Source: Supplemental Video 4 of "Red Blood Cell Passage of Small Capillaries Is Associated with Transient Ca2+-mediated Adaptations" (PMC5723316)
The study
The authors apply different kinds of mechanical stimulation to red blood cells, including swelling, touching with a pipette and flow through narrow channels, and measure intracellular calcium. They also film red cells in the capillaries of living mice.

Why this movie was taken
It belongs to the in vivo part. Red cells from sibling C57BL/6 mice were loaded outside the body with the calcium dye Fluo-4 (brighter when calcium rises) and transfused into an anaesthetised mouse with a dorsal skinfold chamber. Only the transfused cells carry the dye. The movie follows a cell passing a capillary bifurcation into the branch of constant calibre, the control for a branch that narrows. Single panel, widefield fluorescence, 40x water objective, 'fire' false colour for intensity. Acquired at 212 images/s (about 4.7 ms per frame); 52 frames. No clock or scale bar is mentioned.

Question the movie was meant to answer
How does the Fluo-4 signal of a red cell behave as it travels through a capillary of constant calibre?

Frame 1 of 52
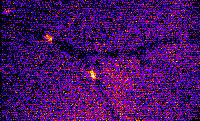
Red cells are crossing a skin capillary network in a living mouse, and a few of them report their own calcium. A mouse red cell is about 6 µm across, so in a narrow capillary it must fold and travel in single file. Resting free calcium inside is kept very low, tens of nanomolar, by the plasma membrane calcium pump against about a millimolar in plasma. Even brief opening of a mechanosensitive channel such as Piezo1 could therefore raise it, and in other work that calcium activates Gardos channels, with loss of potassium and water (PMC5732905). The experiment asks whether transit through a branch of constant calibre, without extra squeezing, changes the Fluo-4 signal.

Two transfused cells stand out clearly now, one at the upstream or downstream end of a dark, curving vessel and one below it, apparently in another vessel whose walls are not visible; a fainter patch at the field edge may be a third. The dark track is probably the lumen, where haemoglobin in the many unlabelled host cells absorbs tissue background light. The lower cell looks brighter, but dye loading and focus differ between cells, so this does not establish higher calcium. Flow direction and any calcium change need later frames.

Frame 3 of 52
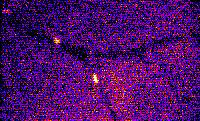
Flow direction is now clear: the upper labelled cell is upstream, carried along the dark lumen toward the middle of the field, while the lower cell moves away from that region. The lower cell is therefore probably in a daughter branch of the same vessel rather than a separate one, with the other branch continuing as the dark track.

In about 9 ms the upper cell advances roughly one cell length, about 1.7 times as far as the lower cell. A parent capillary that splits its flow between two branches would produce this slowing. The two daughters are not alike: the lower one has the slimmer lumen, roughly three-quarters as wide as the other, so it is probably the branch that narrows and the other is the constant-calibre control. The dark stretch ahead of the upper cell also shifts downstream, as expected of a moving column of unlabelled host red cells.

The lower cell lies lengthwise along its path, consistent with confinement by the wall of this narrower branch. Both cells stay bright, and their small intensity differences are within noise and changes in orientation or focus, so no calcium change is established. The faint edge patch hardly moves.

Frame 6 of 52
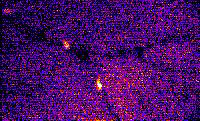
The upper labelled cell begins to slow as it nears the bifurcation: it covers a little over one cell length in 14 ms, about a fifth slower than before, while the lower cell keeps its pace and moves about two-thirds as far down its branch. Host cells show the same fall in speed along this stretch, so the cause is probably the vessel, which widens toward the fork, rather than something about this cell.

The unlabelled host cells ahead of the upper cell now form a more compact dark group: its rear advances while its front barely moves. These cells are probably slowing or bunching as they reach the junction, although some could be turning into the lower branch. In the other branch the dark track breaks into patches, probably small groups of host cells separated by plasma.

The lower cell is brightest at its leading end, with a fainter tail. An asymmetric shape with more cell volume in front would explain this without local calcium entry. The upper cell's weaker, patchier signal stays within frame-to-frame flicker, so neither cell shows a calcium change.

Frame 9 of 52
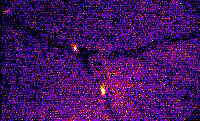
Host red cells are now turning into the lower daughter branch, which exposes the bifurcation just ahead of the upper labelled cell. Their compact dark group first stretches down the lower branch, then forms a narrow column pointing toward the lower labelled cell. This supports turning rather than the bunching I favoured earlier, and strengthens the case that the lower cell took this route.

The other branch also carries host cells: its dark patches become a more continuous line out to the field edge. Both daughters are therefore perfused, and the upper cell's choice remains open. At such junctions the faster branch usually draws more than its share of cells.

The upper cell advances about one cell length in 14 ms, slower than before, probably because flow is dividing or cells ahead are turning. The lower cell keeps a steadier pace. The upper cell looks more compact and slightly brighter, but reorientation or focus could explain this; neither cell shows a sustained Fluo-4 change.

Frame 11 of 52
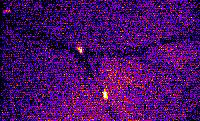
The upper labelled cell has reached the mouth of the bifurcation and now moves no faster than the cell ahead of it in the lower branch; each advances just over half a cell length in about 9 ms. It has therefore lost its earlier lead in speed. Blood probably slows there as it divides between two branches, although a brief wait behind the turning host cells would look the same.

Those host cells have moved on: their dense column in the lower branch stretches, thins and fades as its front moves away from the junction. They are probably spacing out, with plasma between them, or dropping out of focus. Host cells also remain in the other branch, so the upper cell's route is still undecided. Its leading end points obliquely into the fork, with a dimmer trailing part.

Fluo-4 in both cells varies only within frame-to-frame flicker, giving no evidence of calcium entry as the cell meets the junction.

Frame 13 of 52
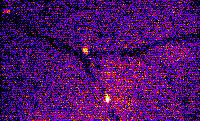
The upper labelled cell is now crossing the junction and probably heading for the continuing branch: in about 9 ms it slides mostly sideways along the far wall of the fork, past the mouth of the lower branch. Its oblique tilt on arrival therefore did not predict a turn downward, although it has not yet cleared the fork and could still be drawn in. A cell nearer one wall tends to be carried by the plasma streaming into that side's branch.

Unlabelled host cells follow close behind, forming a dark column along the parent vessel that leads past the labelled cell into the lower branch, so both daughters remain supplied.

The upper cell changes from elongated to compact, probably by rotating or relaxing in the wider junction. Its Fluo-4 signal is spread more evenly, while the total hardly changes, which fits reorientation. The lower cell advances at a similar pace and stays bright. Neither shows evidence of calcium entry.

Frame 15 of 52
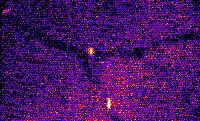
The upper labelled cell has now passed the mouth of the lower branch and is entering the continuing one, so its route is almost settled. In about 9 ms it moves roughly half a cell length or slightly more along that branch, while host cells behind it still form a dark column bending into the lower branch. Successive cells are therefore taking different daughters, probably according to which side of the dividing plasma stream each one lies on. Host cells further along the continuing branch also move downstream, with a gap opening between two groups, so the labelled cell is joining moving blood.

The upper cell stays compact and roughly rounded, without visible lengthening at the branch entrance. Its brightest part shifts from one side to the centre, which fits rotation. The lower cell becomes narrower and longer along its path, probably by turning edge-on or folding; either would thicken the dye layer in view and raise peak Fluo-4 without calcium entry. Neither cell shows a sustained calcium rise.

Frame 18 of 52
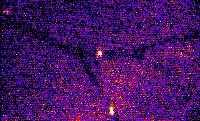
The upper labelled cell is now inside the continuing branch, which settles its route: over about 14 ms it moves roughly one cell length past the fork, while the host cells behind it go the other way. Those cells form a narrow, straight column down the lower branch, probably drawn into single file as they leave the wider junction. Ahead of the labelled cell, the host cells near the field edge clear out downstream and the group behind them stretches after them, so this branch keeps flowing.

The labelled cell advances only about a fifth faster than the lower one. Such near-equal velocities in the two daughters are common at diverging capillary forks in mouse cortex (PMC6750893). They do not mean equal flow: the lower lumen is narrower, so the continuing branch probably carries most of the blood.

The labelled cell stays compact, with no lasting elongation at the entrance, so the branch does not visibly squeeze it. Its Fluo-4 signal runs slightly brighter across the fork than in the parent vessel, by about a tenth in total. Reorientation or focus could account for this, and later frames must show whether it lasts. The lower cell's narrow, elongated form has shortened again and its brightness varies only slightly, which fits tumbling or changing focus better than calcium entry.

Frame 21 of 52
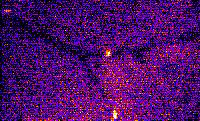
Host red cells are now following the labelled cell into the continuing branch, so the junction no longer sends the trailing cells only into the lower one. The column that had turned down the lower branch moves on downstream over about 14 ms, while newly arriving host cells spread across the fork and form a dark line reaching almost to the labelled cell. The partition probably shifts from cell to cell, with each cell's position in the dividing stream and the cells already filling each branch influencing its route.

The labelled cell advances about one cell length, farther than the lower cell, behind a small host group moving ahead of it. A dark patch farther along hardly moves. It lies where a second, thinner side branch leaves the continuing vessel, so host cells probably gather there as they slow or turn off.

The labelled cell stays compact. Its Fluo-4 signal spreads and dims slightly at its trailing side, within earlier flicker, so entering this branch brings no detectable calcium rise so far.

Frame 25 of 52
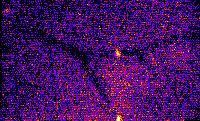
The labelled cell travels down the continuing branch without a hold-up, but it is slowing: it covers little more than one cell length in 19 ms, about a sixth slower than just after the fork. Host cells move through this stretch at a similar pace, so the slowing is probably set by the vessel, whose lumen looks slightly wider here, rather than by wall contact. The dark host-cell patch ahead stays at the mouth of the thinner side branch and now points into it, as expected if some host cells turn off there.

Behind it, the junction again favours the lower branch. The host cells turn into a long, continuous dark column there, leaving only a faint trail toward the labelled cell. The partition thus keeps changing within tens of milliseconds, probably as small groups of cells alter the resistance of each branch.

The labelled cell remains compact, ending slightly oblique. Its Fluo-4 peak is weaker than when it crossed the fork, so the slight brightening there did not build up. Tilt or focus explains this most simply, and there is still no sign of calcium entry. The lower cell is leaving the field, and its cropped signal can no longer be compared reliably.

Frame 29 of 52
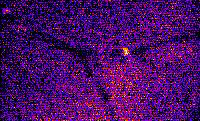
The labelled cell keeps travelling through the continuing branch, about one cell length in 19 ms, now roughly a quarter slower than just after the fork, though nothing visibly obstructs it. It approaches the second fork, where the front of the dark host group stays at the mouth of the thinner side branch and a fainter line continues along the main vessel toward the field edge. Host cells probably slow and divide there.

In the lower branch, the continuous host column breaks into separate groups, probably with plasma between them. The lower labelled cell has left the field. Far upstream, a faint signal enters the parent vessel, probably another transfused cell carrying little dye or out of focus.

The remaining bright cell's Fluo-4 signal alternates between compact and broader, patchier forms without a progressive increase. Rotation, small deformations or noise could produce this, and no calcium rise accompanies passage along this branch so far.

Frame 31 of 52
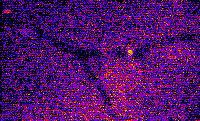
Host red cells are again crossing the fork toward the continuing branch. The front of their dark column in the parent vessel pushes straight past the mouth of the lower branch, while its rear thins upstream as the group moves through. Separate host groups in the lower branch also keep moving downstream, so both daughters stay perfused while the partition probably shifts again.

The labelled cell advances about half a cell length in about 9 ms, with a faint dark patch, probably a host cell, travelling behind it. The gap to the dark patch ahead narrows because that patch marks the mouth of the thinner side branch, a fixed place. Behind the host column, the dim transfused cell moves down the parent vessel faster than the bright cell, as cells did there before the flow divided.

The bright cell's Fluo-4 signal briefly extends across the vessel, then becomes smaller and slightly weaker. The calcium pump would be expected to need much longer to clear a calcium load, so rotation, tilt, focus or noise explains this better. Still no calcium rise is evident.

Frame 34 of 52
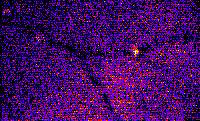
The labelled cell reaches the second fork at its slowest pace so far, about two-thirds of a cell length in 14 ms, more than a third slower than just after the first fork. Host cells also slow over this stretch, where the lumen looks wider, and the decline is gradual. It therefore looks like a property of the vessel rather than an obstruction of this cell. The main vessel bends gently here toward the field edge, and the narrow dark host group just ahead follows it.

In the lower branch, host cells appear as two slender groups with a clear gap, probably folded cells in single file separated by plasma. The dense column at the fork thins as it drains into both daughters, with some cells still trailing behind the labelled cell. The dim transfused cell keeps moving down the parent vessel, at more than twice the bright cell's speed.

The labelled cell's Fluo-4 signal stretches across the vessel, compacts, then ends as a brighter core with a dim extension. Its strength is now back near that of the first frames, so the slight brightening at the fork did not last. Tilting or folding could redistribute the dye signal this way, and calcium entry is not established.

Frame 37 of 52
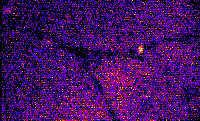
The labelled cell passes the second fork and stays in the main vessel, covering about two-thirds of a cell length in 14 ms with no stop. The dark patch beside it, on the outer side of the bend, lies in the mouth of the thin side branch and is probably host cells slowing or turning off there. Ahead, host cells form a dark line out to the field edge, so the main lumen is open. A longer host column crosses the first fork and reaches almost to the labelled cell, so more red cells are probably entering this branch.

Separate host groups still leave through the lower branch. Upstream, the dim transfused cell continues along the parent vessel.

The labelled cell's Fluo-4 signal becomes compact, narrows across the vessel, then broadens. It stays bright, but its peak does not climb progressively. Rotation or slight bending at the fork explains this without calcium entry.

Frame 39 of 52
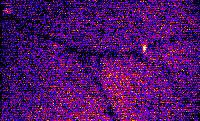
The labelled cell moves on beyond the second fork in the continuing vessel, about half a cell length in 9 ms, slightly faster than while it was passing the side branch. The host-cell line ahead breaks up and mostly clears toward the field edge, as expected if those cells are carried downstream, though some may drop out of focus. Behind it, a more continuous host column now spans the first fork and extends into this branch, while only patchy groups remain in the lower one. The partition has probably swung again.

Upstream, the dim transfused cell follows the parent vessel toward the first fork and covers about twice the bright cell's distance. This again fits faster parent flow dividing between two daughters.

The bright cell's Fluo-4 signal narrows along the vessel and stays extended across it, with a concentrated core. An edge-on turn or a fold would stack the dye this way. Its peak remains within earlier flicker, so no calcium rise is established.

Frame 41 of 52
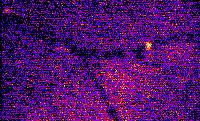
The labelled cell speeds up as it leaves the second fork, advancing a little over half a cell length in 9 ms, about a fifth more than in the previous interval. The lumen looks slimmer beyond that fork than in the wide stretch before it, which would make cells travel faster for the same flow. Host cells follow close behind: the front of their dark column trails the labelled cell, while its rear moves toward the first fork. Ahead, the branch has little dark host-cell signal near the labelled cell, so no queue of cells blocks its way.

Slender host groups still leave through the lower branch, so both daughters remain perfused. In the parent vessel, the dim transfused cell keeps approaching the first fork, moving faster than the bright one. Its signal now stretches along the lumen between host cells ahead and behind, as expected if it is carried in the same file. Its dimness probably reflects dye load or focus rather than lower calcium.

The bright cell's Fluo-4 signal changes from a narrow strip across the vessel to a broader, compact patch, with no clear gain in peak. Turning back from edge-on, or unfolding, would do this; calcium entry is still not evident.

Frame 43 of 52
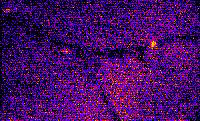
The dim transfused cell nears the first fork along the parent vessel, still somewhat faster than the bright cell, which covers a little over half a cell length beyond the second fork in about 9 ms. The dim cell runs nearer the wall on the lower-branch side than the bright cell did in the same stretch, although its faint outline makes its pace and edges uncertain. Host cells refill the parent vessel behind it, keeping it within the file.

The bright cell draws away from the dark host patch beside the bend, which hardly moves because it marks the mouth of the thin side branch. Host cells in the lower branch keep moving downstream.

The bright cell's Fluo-4 signal ends smaller and weaker, while the dim cell's fades and then becomes more compact. Both changes are within flicker and fit tilt or focus, so calcium entry is still not evident.

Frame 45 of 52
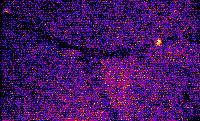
The bright labelled cell keeps gaining speed beyond the second fork, about two-thirds of a cell length in 9 ms, with no sign of wall contact holding it up. It has nearly regained the pace it had just after the first fork. Behind it, host cells fill the parent vessel into a long, nearly continuous dark column reaching the first fork. The slender groups in the lower branch largely clear, so that branch is probably receiving few cells just now, though some may be out of focus.

The dim transfused cell advances at a similar or slightly greater pace, alongside the host column on the side nearer the lower branch. If plasma streams decide its route, that position would favour the lower branch, but its outline is too faint to be sure.

The bright cell's Fluo-4 signal compacts and its peak recovers from the previous dip, becoming brighter. Turning edge-on or returning to focus could concentrate the dye this way; only a rise that persists would suggest calcium entry.

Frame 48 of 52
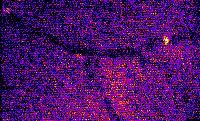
The bright labelled cell holds its recovered speed in nearly equal steps, covering about one cell length in 14 ms, so the vessel still shows no sign of holding it up. Behind it, the front of the host column pushes farther past the first fork into this branch. A slender host group reappears far down the lower branch, which is therefore not empty.

The dim labelled cell becomes more distinct and advances at about the bright cell's pace, slower than it was upstream, as the first cell also slowed on its approach. It stays on the lower-branch side of the host column and is now just short of that branch's mouth, which still favours a turn there, but its route is undecided.

The bright cell's recovered Fluo-4 peak roughly holds while its signal goes from compact to stretched across the vessel. Since the peak neither climbs further nor clearly exceeds earlier maxima, reorientation or folding remains more likely than calcium entry.

The faint edge patch still has not travelled, so it is probably an adherent cell or tissue fluorescence.

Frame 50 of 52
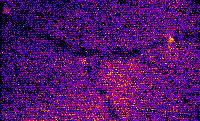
The dim labelled cell is now probably turning into the lower branch. In about 9 ms it moves roughly two-thirds of a cell length obliquely away from the host column, toward dark patches that are probably host cells ahead of it in that branch. This is the route its position beside the column favoured, and it fits division of the plasma stream at the fork, although the cell has only just reached the mouth and could still be redirected. Its Fluo-4 signal is now brighter than along the parent vessel. Leaving the overlap with the absorbing host column or coming into focus could do this, as could calcium entry.

The host column separates into groups with a gap at the fork, probably plasma between cells as some spread out or turn off; its front in the continuing branch hardly advances.

The bright cell advances about half a cell length beyond the bend. Its recovered Fluo-4 peak weakens as a dim extension appears across the vessel. The recovery therefore did not persist, which favours tilt, folding or focus over calcium entry.

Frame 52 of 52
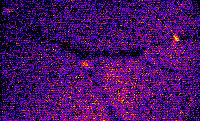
The dim labelled cell continues into the mouth of the lower branch, now clear of the host column, so its turn is nearly settled. It advances about half a cell length in about 9 ms, slightly slower than in the previous interval, while host cells ahead of it move farther down that branch. The host column closes its gap at the fork and pushes its front slightly farther into the continuing branch, so both daughters are still fed.

The dim cell's Fluo-4 signal ends more compact and keeps the extra brightness it showed on reaching the fork, so this is more than a one-frame flicker. Another transfused cell, filmed entering this same lower branch, also brightens there and stays brighter. That branch is the narrowing one, so calcium entry is possible, but better focus or less overlap with absorbing host cells would look alike.

The bright cell moves on without stopping, and its signal narrows into a short strip slanting across the vessel, as a tilted or folded cell would appear. Its peak stays within its earlier range. Over the roughly quarter-second filmed, it crosses two forks and follows the constant-calibre vessel without a sustained Fluo-4 rise, although noise could hide a small one.

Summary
Transfused red cells carrying Fluo-4 travel with unlabelled host cells, seen as dark absorbing columns, through a capillary that divides in two. From 0 to about 50 ms (frames 1–11) the first labelled cell is carried toward the fork, while another moves down the lower, narrower branch and leaves the field by about 130 ms. The first cell slows near the fork, then passes along the far wall at 57–66 ms (frames 13–15). By 80 ms (frame 18) it is inside the continuing branch. If a cell is about 6 µm long, it travels there at very roughly 0.3–0.5 mm/s, without stopping. It slows by more than a third toward a second fork with a thin side branch, passes that at about 155–170 ms (frames 34–37), and speeds up again beyond it. Host cells slow over the same stretch, so the vessel probably sets the pace.

Host cells feed both main branches in changing proportions. A dimmer labelled cell enters from about 130 ms and by 241 ms (frame 52) has nearly completed a turn into the lower branch. The first cell's signal repeatedly compacts, broadens and tilts, consistent with rotation or folding.

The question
In this one cell, Fluo-4 shows no sustained rise as it approaches the fork (frames 1–11), enters the continuing branch (13–18) and travels along it (18–52). Its total signal is about a tenth higher while crossing the fork (11–20), returns near its starting level by 31–35, and then only fluctuates. Tilt, focus and noise explain this more simply than calcium entry and clearance. Measured in the same way, a cell entering the narrowing branch in the companion movie becomes roughly a quarter brighter and stays so over the time filmed, so a lasting change of that size would have been seen here.

The movie therefore answers partly. It argues against a large, lasting calcium increase in the constant-calibre branch, but a small one could be hidden. Fluo-4 is not ratiometric, the calibre can only be inferred from the dark lumen and is not perfectly uniform, and a response after 241 ms would be missed.

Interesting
1. Position in the stream may predict route. The first cell rode the far side of the fork and continued onward (frames 13–18); the dim cell ran on the lower-branch side and turned there (43–52), as did the cell in the companion movie. Plasma streamlines could carry each cell into its nearer branch. Confidence is low to moderate, with three cells. Test: track many labelled cells with a plasma label showing the walls.

2. The fork changes its partition within tens of milliseconds. Host cells favour the lower branch around frame 25, the continuing one around 39–41. The two branches nevertheless keep similar cell speeds, as is common at capillary forks in mouse cortex (PMC6750893). Small groups may alter branch resistance. I am fairly confident of the fluctuation, less of the cause, since cells leave focus. Test: count cells in both branches over longer recordings and correlate occupancy with the next cell's route.

3. The dim cell becomes brighter as it reaches the narrowing branch and stays so to the end (frames 49–52), as the companion cell did. Calcium entry is possible; better focus or less overlap with absorbing host cells is equally plausible. Test: co-load a calcium-insensitive dye, film longer, and compare cells given a Piezo1 blocker.

